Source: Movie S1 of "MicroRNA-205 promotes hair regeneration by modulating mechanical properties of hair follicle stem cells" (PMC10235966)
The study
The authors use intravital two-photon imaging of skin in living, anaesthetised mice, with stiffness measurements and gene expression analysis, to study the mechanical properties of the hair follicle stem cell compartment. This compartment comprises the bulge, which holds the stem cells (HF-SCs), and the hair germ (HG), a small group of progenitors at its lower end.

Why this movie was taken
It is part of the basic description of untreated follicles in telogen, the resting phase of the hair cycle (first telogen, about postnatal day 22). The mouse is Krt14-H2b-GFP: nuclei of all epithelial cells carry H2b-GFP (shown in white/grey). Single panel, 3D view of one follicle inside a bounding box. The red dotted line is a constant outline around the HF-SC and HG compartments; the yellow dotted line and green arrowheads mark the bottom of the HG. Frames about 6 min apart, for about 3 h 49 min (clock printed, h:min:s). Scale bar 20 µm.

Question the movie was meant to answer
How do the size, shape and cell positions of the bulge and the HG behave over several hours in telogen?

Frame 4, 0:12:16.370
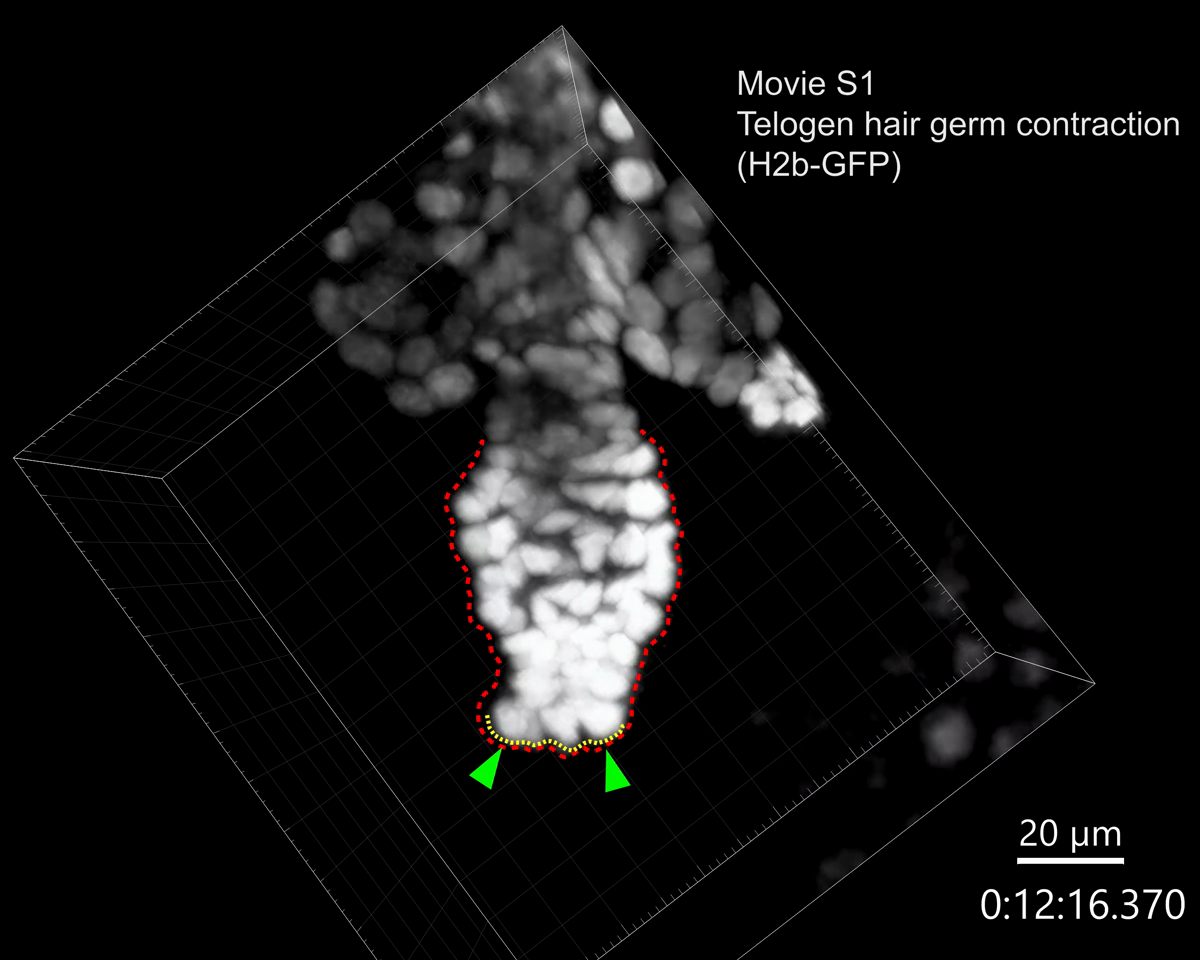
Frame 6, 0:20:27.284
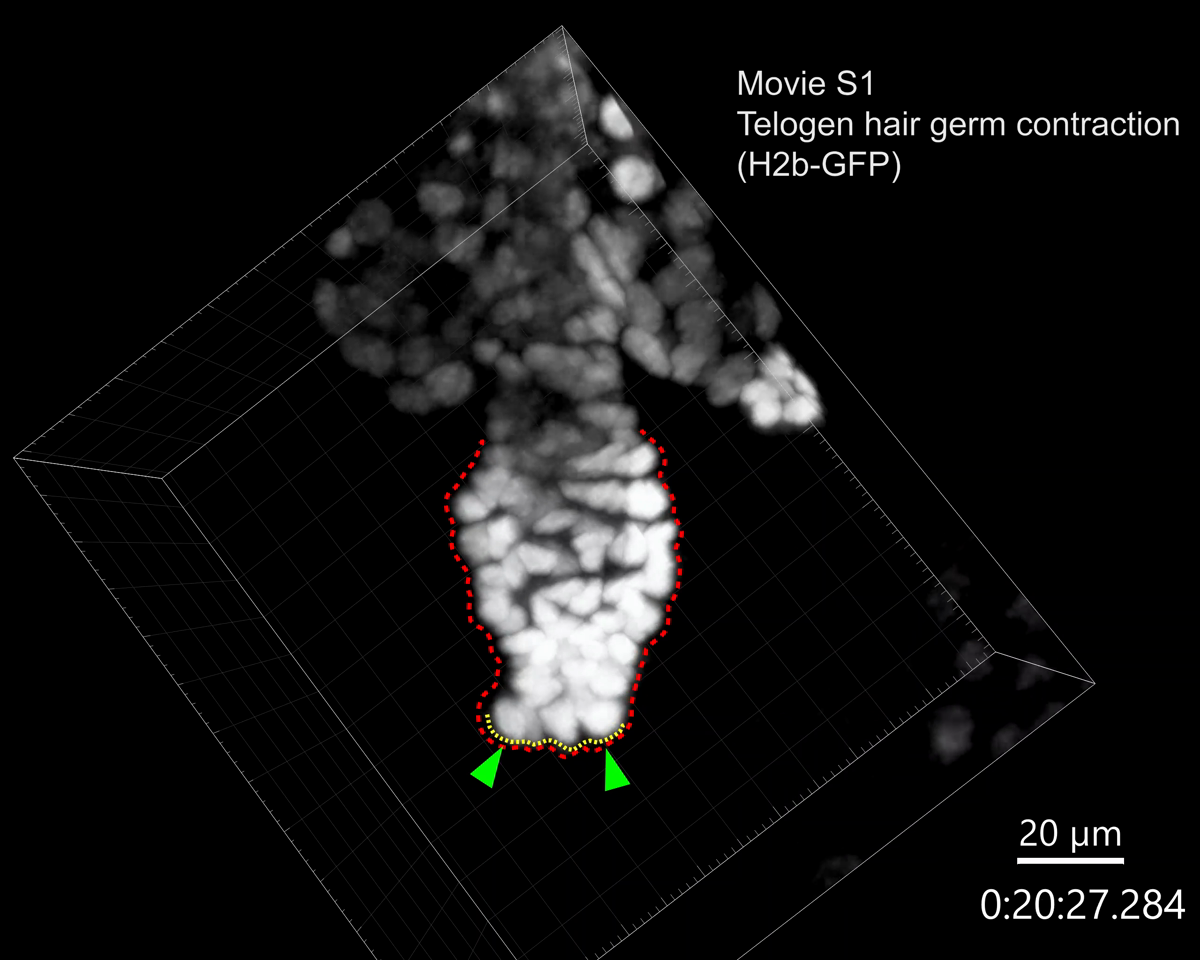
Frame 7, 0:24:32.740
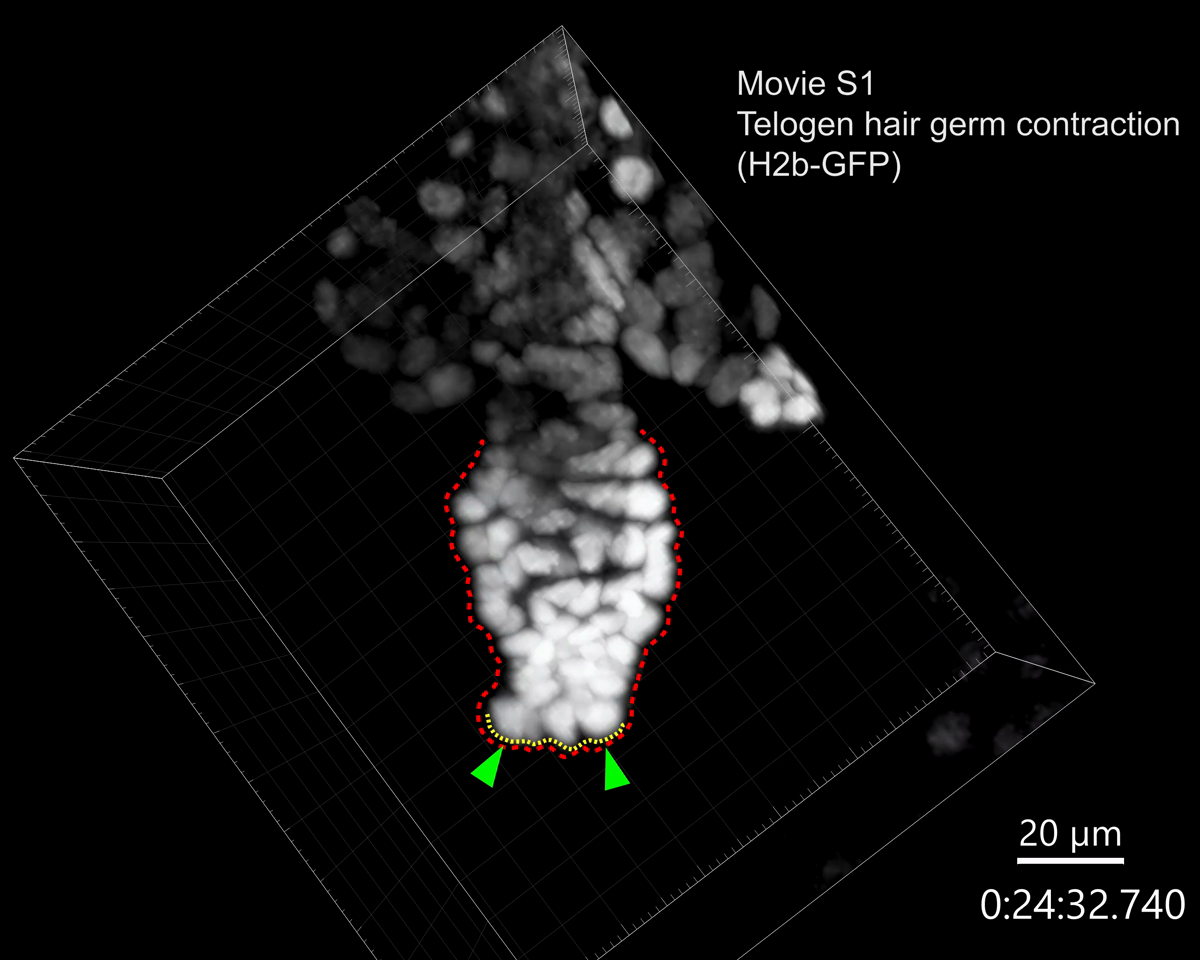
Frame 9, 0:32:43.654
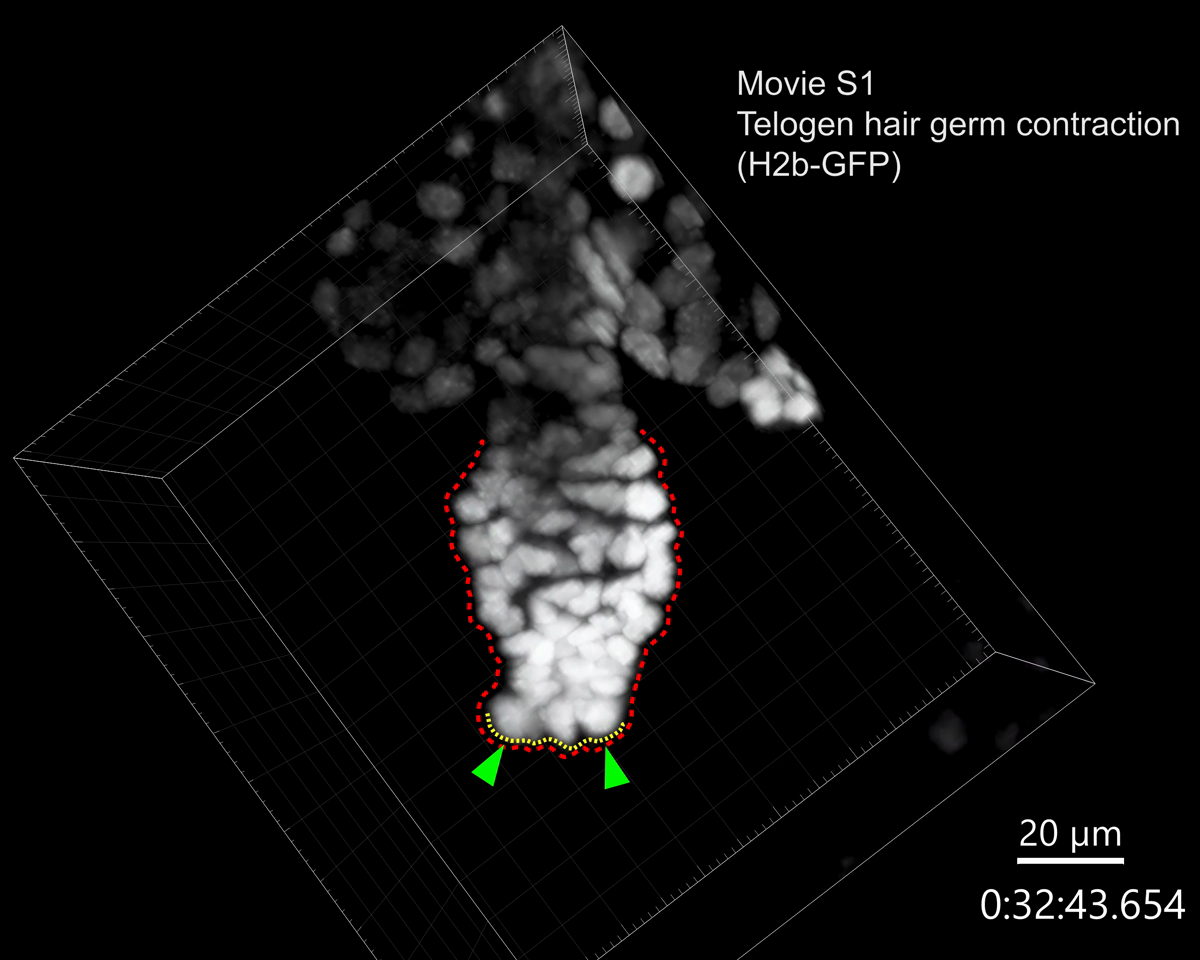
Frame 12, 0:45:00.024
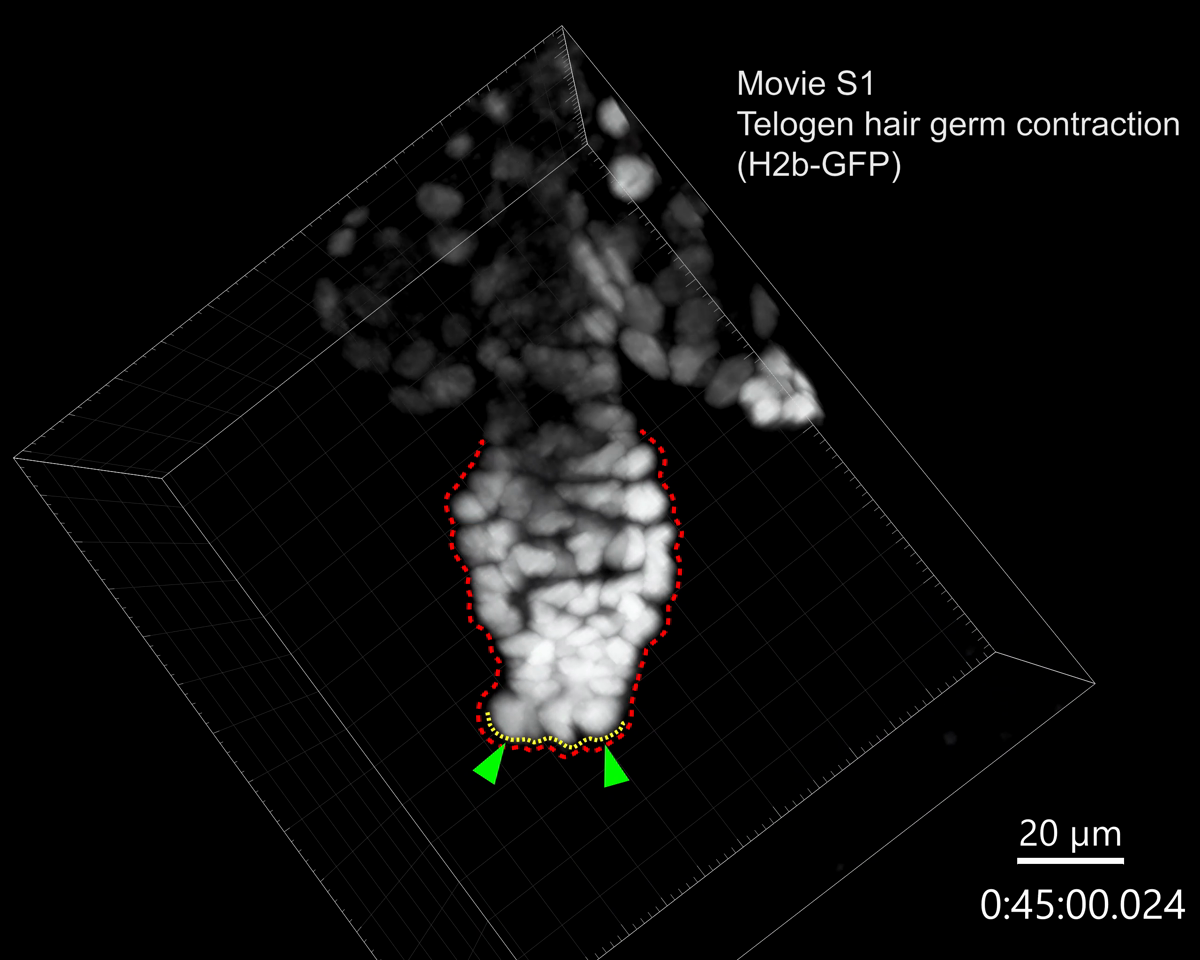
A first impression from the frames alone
A resting HG shortens by about 2 µm toward a stationary bulge, without visible division or cell loss. Frames: the lower HG nuclei and the marked base rise gradually and in one direction. The rise is about 0.5 µm by 0:45, 1 µm by 1:13 and 2 µm by 2:43. The large marginal bulge nucleus and the mid-bulge gaps stay at the same height. Established knowledge: telogen follicles are quiescent, so turnover is not expected to remodel the HG. Inference: progenitors change shape or packing over hours. Progenitor actomyosin could pull the base up or the unlabelled papilla could push it. The slow pace suits viscous creep or repacking better than a muscle-like twitch. A change in HG tilt toward or away from the viewer could mimic part of this in a projection.

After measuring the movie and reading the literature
Resting hair germ creeps toward a steady bulge
In one resting mouse hair follicle, the small progenitor cluster below the stem cells moves up by about 2.5 µm over two and a half hours while the stem-cell region barely changes, which is the event the paper's authors made this movie to show.

The hair germ (HG) in this resting follicle does shorten toward the bulge, and this is what the authors made the movie to show. What drives it cannot be tested here: the raw 3D stack, a papilla label and a myosin perturbation are missing.

Observation. Tracked nuclei at the HG base (3 of 3 patches) rise about 2.2 µm in image coordinates between 0:12 and 2:43, at the pace the first reader gave. Relative to nine bulge patches the rise is 2.5 µm, two thirds of it by 1:13, with a plateau after about 3:08. Edges measured without tracking agree. The bulge keeps its size within 1 % but shifts and turns slightly in the first hour, so it is strictly still only later. One of seven HG patches moved less, and the first frames are saturated. No division or loss was visible in the frames viewed, but cells were not fully counted.

Other movies. One of four repeats it: S3, with a membrane reporter. S2, also in telogen, mostly lengthens with short reversals. Early anagen S4 and miR-205 S5 lengthen.

Where it happens. In S1 from 0:49 to 3:12 bulge rows stay within 1.5 px while HG rows move 7-8 px, with the step near the neck. Artificial controls show that the method separates a step from even compression. But the left half is less clean, S3 is inconclusive, and S4 and S5 are graded. This is one follicle only, and tilt about the neck could look the same.

Source paper. The movie is titled 'Telogen hair germ contraction'. The text reports about 25 % volume loss, Fig. 1C plots it and Fig. S2B,C plot the constant bulge. Only 4 of 31 HGs contract continuously. The first reader's finding is the paper's own result.

Cause. Actomyosin stains, stiffness and miR-205 data support contractility indirectly. Mounting presses the ear under a cover glass and many follicles change soon after imaging starts; I saw no test of settling. Volumes may be partly affected by dimming or by the crop box (inference), though S5 argues against a simple brightness link.

Verdict: observation confirmed, mechanism undetermined, already in the source paper. The remaining detail, the step at the neck, rests on one follicle and did not generalise.

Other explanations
1. Tilt of the HG about the neck. For: near-uniform shift of visible HG rows. Against: early narrowing and the authors' 3D volume loss. Part of the shift about 25-30 %; sole cause about 10 %. Test needed: raw 3D stack; cannot be run.
2. Brightness or segmentation artefact. For: saturation collapses while plotted volume falls fastest; S1 dims as it contracts, and S2, S4 and S5 brighten at first. Against: tracked movement at steady brightness after f13; S5 goes on lengthening to about frame 35 while already dimming, which breaks a simple brightness link. Movement about 3 %; inflating part of the plotted volume about 30 %. Also, Fig. S1A defines the HG with a crop box; if that box stayed fixed, block movement past its upper edge would lower the volume. Whether it was fixed is not stated.
3. Whole-follicle drift: about 2 %, since movement remains in the bulge frame.
4. Settling after mounting (ear flattened, cover glass pressed down). For: two thirds of movement in the first hour, bulge also shifting; many heat-map rows change soon after start. Against: directions differ between follicles, anagen and miR-205 groups differ, daily imaging also shows volume change. About 40 %. No test possible here.
5. Papilla push: unlabelled, untestable.
6. Cell loss or division: below 3 %.

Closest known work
PMC10235966 (opened): the source paper; same movie and same claim, with volumes for 31 follicles. Left as new: only the axial profile of one follicle.
PMC10866703 (opened, passages): contractile fibroblasts plus epithelial myosin deform the embryonic hair placode, with volume-preserving cell elongation. Same idea of two compartments pulling; differs in stage (embryo, not telogen), in direction (elongation, not shortening) and in having no volume loss.
PMC10588663 (search opening only, not opened): catagen regression with cell death; different phase.
Searches on HG contraction, follicle imaging, mechanics and sheath contraction returned no other paper on telogen HG pulsation (33 was off target). Titles and abstracts of open PMC only.

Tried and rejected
The step at the neck as a general rule: tested in three other movies and not supported (0 of 3 clear; S3 inconclusive, S4 and S5 graded), so narrowed to S1. Brightness and HG size as a tight link: S5 breaks it. Dermal landmarks in S1: background cells fade out early, none usable. Two upper patches locked onto the fixed box or overlay and were dropped. Sebaceous ring patch in S3 lost correlation (0.42). S3 HG-low sideways values jumped between frames and were not used. Scale bars of S2 and S4 could not be read automatically, so those stay in pixels. An apparent 6-7 px jump in S2 at frames 21-23 shows in one edge column (689 to 696) but barely in the other (689 to 691), with a transient 3 px bulge shift: not claimed. Fixed-threshold areas shrink in the bulge too, so not used as size.

